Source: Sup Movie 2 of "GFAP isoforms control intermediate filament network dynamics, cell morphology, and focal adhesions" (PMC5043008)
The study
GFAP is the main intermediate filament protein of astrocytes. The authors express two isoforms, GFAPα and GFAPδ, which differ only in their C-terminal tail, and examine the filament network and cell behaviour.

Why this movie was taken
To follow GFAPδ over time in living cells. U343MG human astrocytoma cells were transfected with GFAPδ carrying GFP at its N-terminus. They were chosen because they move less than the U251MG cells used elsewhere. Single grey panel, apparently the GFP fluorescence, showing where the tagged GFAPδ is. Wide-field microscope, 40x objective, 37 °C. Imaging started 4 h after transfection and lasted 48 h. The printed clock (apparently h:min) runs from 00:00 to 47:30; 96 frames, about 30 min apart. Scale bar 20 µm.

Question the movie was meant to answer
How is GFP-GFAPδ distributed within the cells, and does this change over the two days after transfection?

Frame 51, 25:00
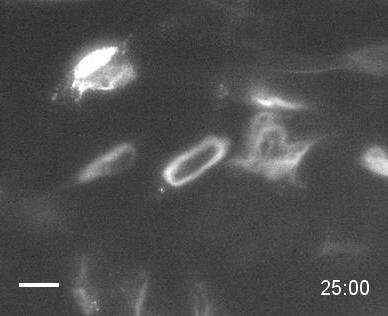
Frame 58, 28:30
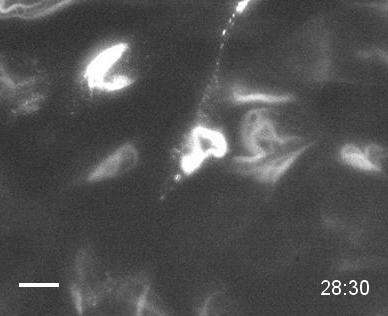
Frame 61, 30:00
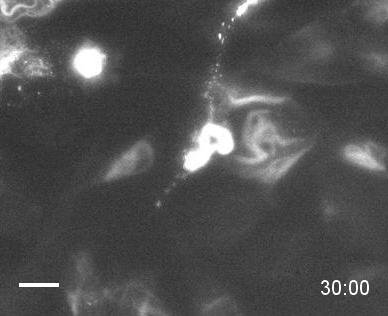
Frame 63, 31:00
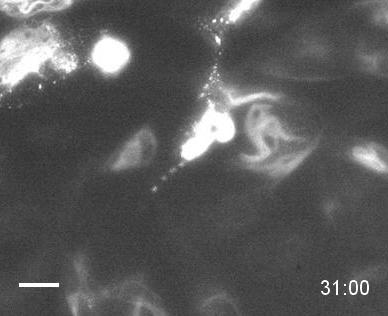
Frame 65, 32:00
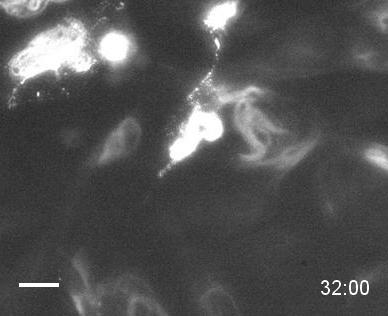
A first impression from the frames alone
Cells hold a modest signal for many hours, then brighten steeply as they collapse. Seen: the caged cell changes little in rim brightness between about 12:00 and 25:00, then thickens to saturation by about 30:00. The left-hand cell is dim for over 30 h, then brightens and begins to saturate within a few hours. The far-side cell also goes from dim to saturated over a few hours. Steady expression would predict a smoother rise. Inference: collapse might itself raise the signal by concentrating protein, thickening the cell or slowing GFAPδ degradation; alternatively, expression might surge late. The causal direction matters, because the dose explanation assumes brightness comes first.

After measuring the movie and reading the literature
Some cells' GFAPδ signal stalls, then rises late
In 11 of 107 tracked signals in one recording of cells making a fluorescent filament protein, the total stayed nearly flat for hours and then rose, and the network did not shrink as it rose, so packing alone does not explain the late brightening; what starts the rise was not tested.

The first reader saw cells hold a modest GFP-GFAPδ signal for hours, then brighten steeply, and asked whether collapse raises the signal. The brightening is real in all three named cells (the third identified by inference). Its cause cannot be settled here: there is one channel, one recording, clipped pixels, and no reporter or synthesis block.

I measured total signal per cell, which concentration alone should not change. In the caged cell the total fell slightly, from 188k to 171k, between 9:30 and 25:00 while the network's area fell by a third and its brightness rose by half. Packing therefore went on with no gain in total. From frame 51 the total climbed, 167k to 281k in six frames. The left cell was flat for frames 36-82, then nearly doubled in three hours with area unchanged. The bottom-right cell turned up at 35.9 h.

In one cell I could look far from the nucleus. A region about 90 µm from the cage was at baseline through frame 50 and gained puncta from frame 51, together with the cage. If it belongs to the caged cell, the change was cell-wide.

Sup Movie 1 is the full field of the same recording, so it adds cells but is no replicate. Of 107 tracks, 11 meet strict plateau-then-rise criteria; 31 plateau without a qualifying rise and 38 show no plateau. In 10 strict tracks with unclipped frames after onset, none shrank by more than 4 % at the rise and 7 enlarged. That speaks against concentration as the cause.

Several results limit the claim. Onset is not always abrupt: 3 of those 10 tracks fit accelerating growth better. In four strict tracks the total crept up before onset. Nine of 11 shrank beforehand, so a delayed effect of packing remains possible, although plateau level, density and area did not predict risers and nuclear narrowing did not precede the caged rise.

Renewed synthesis is my preferred cause (about 65 %); slower degradation is untested. No division was seen in the caged or left cell, although plasmid expression usually begins after mitosis.

The source reports rising expression followed by collapse (Fig. 3), and Sup Figs 4-5 show fixed cells only. What remains is modest: a pause before a late rise in a minority of tracks, and packing separate from total. Uneven transient expression is ordinary.

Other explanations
1. Packing concentrates signal: explains local brightness during the caged plateau, not the rise in total; 0 of 10 strict tracks shrank by more than 4 % at the rise. About 5 %.
2. Slower degradation, local or cell-wide: not tested. Against a local form: the left network was compact from about frame 46 with a flat total until frame 82, and remote puncta rose with the cage in 1 cell. For: 3 of 10 rises accelerate. About 15 %.
3. Delayed effect of packing on expression (stress, or nuclear damage admitting plasmid): not excluded; packing precedes the rise in 9 of 11. Against: plateau level, density and area did not separate 17 risers from 30 plateau-only tracks (p = 0.56, 0.31, 0.20), and the caged nucleus outline narrows only at frames 52-53, after the rise began. About 10 %, a possible cause of renewed synthesis.
4. Neighbour overlap: real in tracks 28 and 76, removed; possible in the caged cell after about frame 62; some kept tracks lie near bright cells. About 8 %.
5. Focus, lamp or gain: onsets spread over 17.5-40.5 h (21 called tracks) while other cells stay flat. <2 %.
6. Smooth rise hidden by clipping: pre-onset frames of the three named cells are unclipped or nearly so. <2 %. Creeping totals in 4 tracks fit a gentler acceleration.

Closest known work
Nearest opened: PMC5043008 (source): same recording, rising expression then collapse; left as new is only the flat interval before a late rise, and that total and packing change separately.
PMC5775383 (opened, passages): single CHO cells after lipoplex transfection mostly rise linearly, with a high-producer subset; same heterogeneity, no plateau-then-rise in what I read.
PMC8776997 (opened, passages): plasmid expression in HeLa and U2OS begins only after mitosis, rarely after nuclear-envelope rupture; concerns first onset, not a second rise.
PMC6913036 (opened, passages): review; mutant GFAP and the proteasome, but faster GFAP turnover in mutant mice; no single-cell course.
PMC4169511 and PMC11969153: title and opening only, not opened.

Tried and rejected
First segmentation merged the caged cell with neighbours; seeded masks still merged at frames 52-53, resolved by a hand cut, and at 63-66, unused. Detector calls cut from 21 to 17 and 11 after gallery inspection. A general abrupt linear onset, claimed in my first draft, is withdrawn: hinge preferred in 7 of 10, not 3; for the left cell the automatic unclipped track favours hinge by only 2.4, against 26 in the manual fit. Tracks 15 and 24 had no unclipped frames after onset in that test. Predicting risers from plateau level, density or area: no difference. Nuclear squeezing before onset: not seen. Left-cell registration: r 0.87-0.91 throughout, so it shows kept layout only, and scaling varied by about 20 % between nominally flat frames. A search was refused, allowance spent.

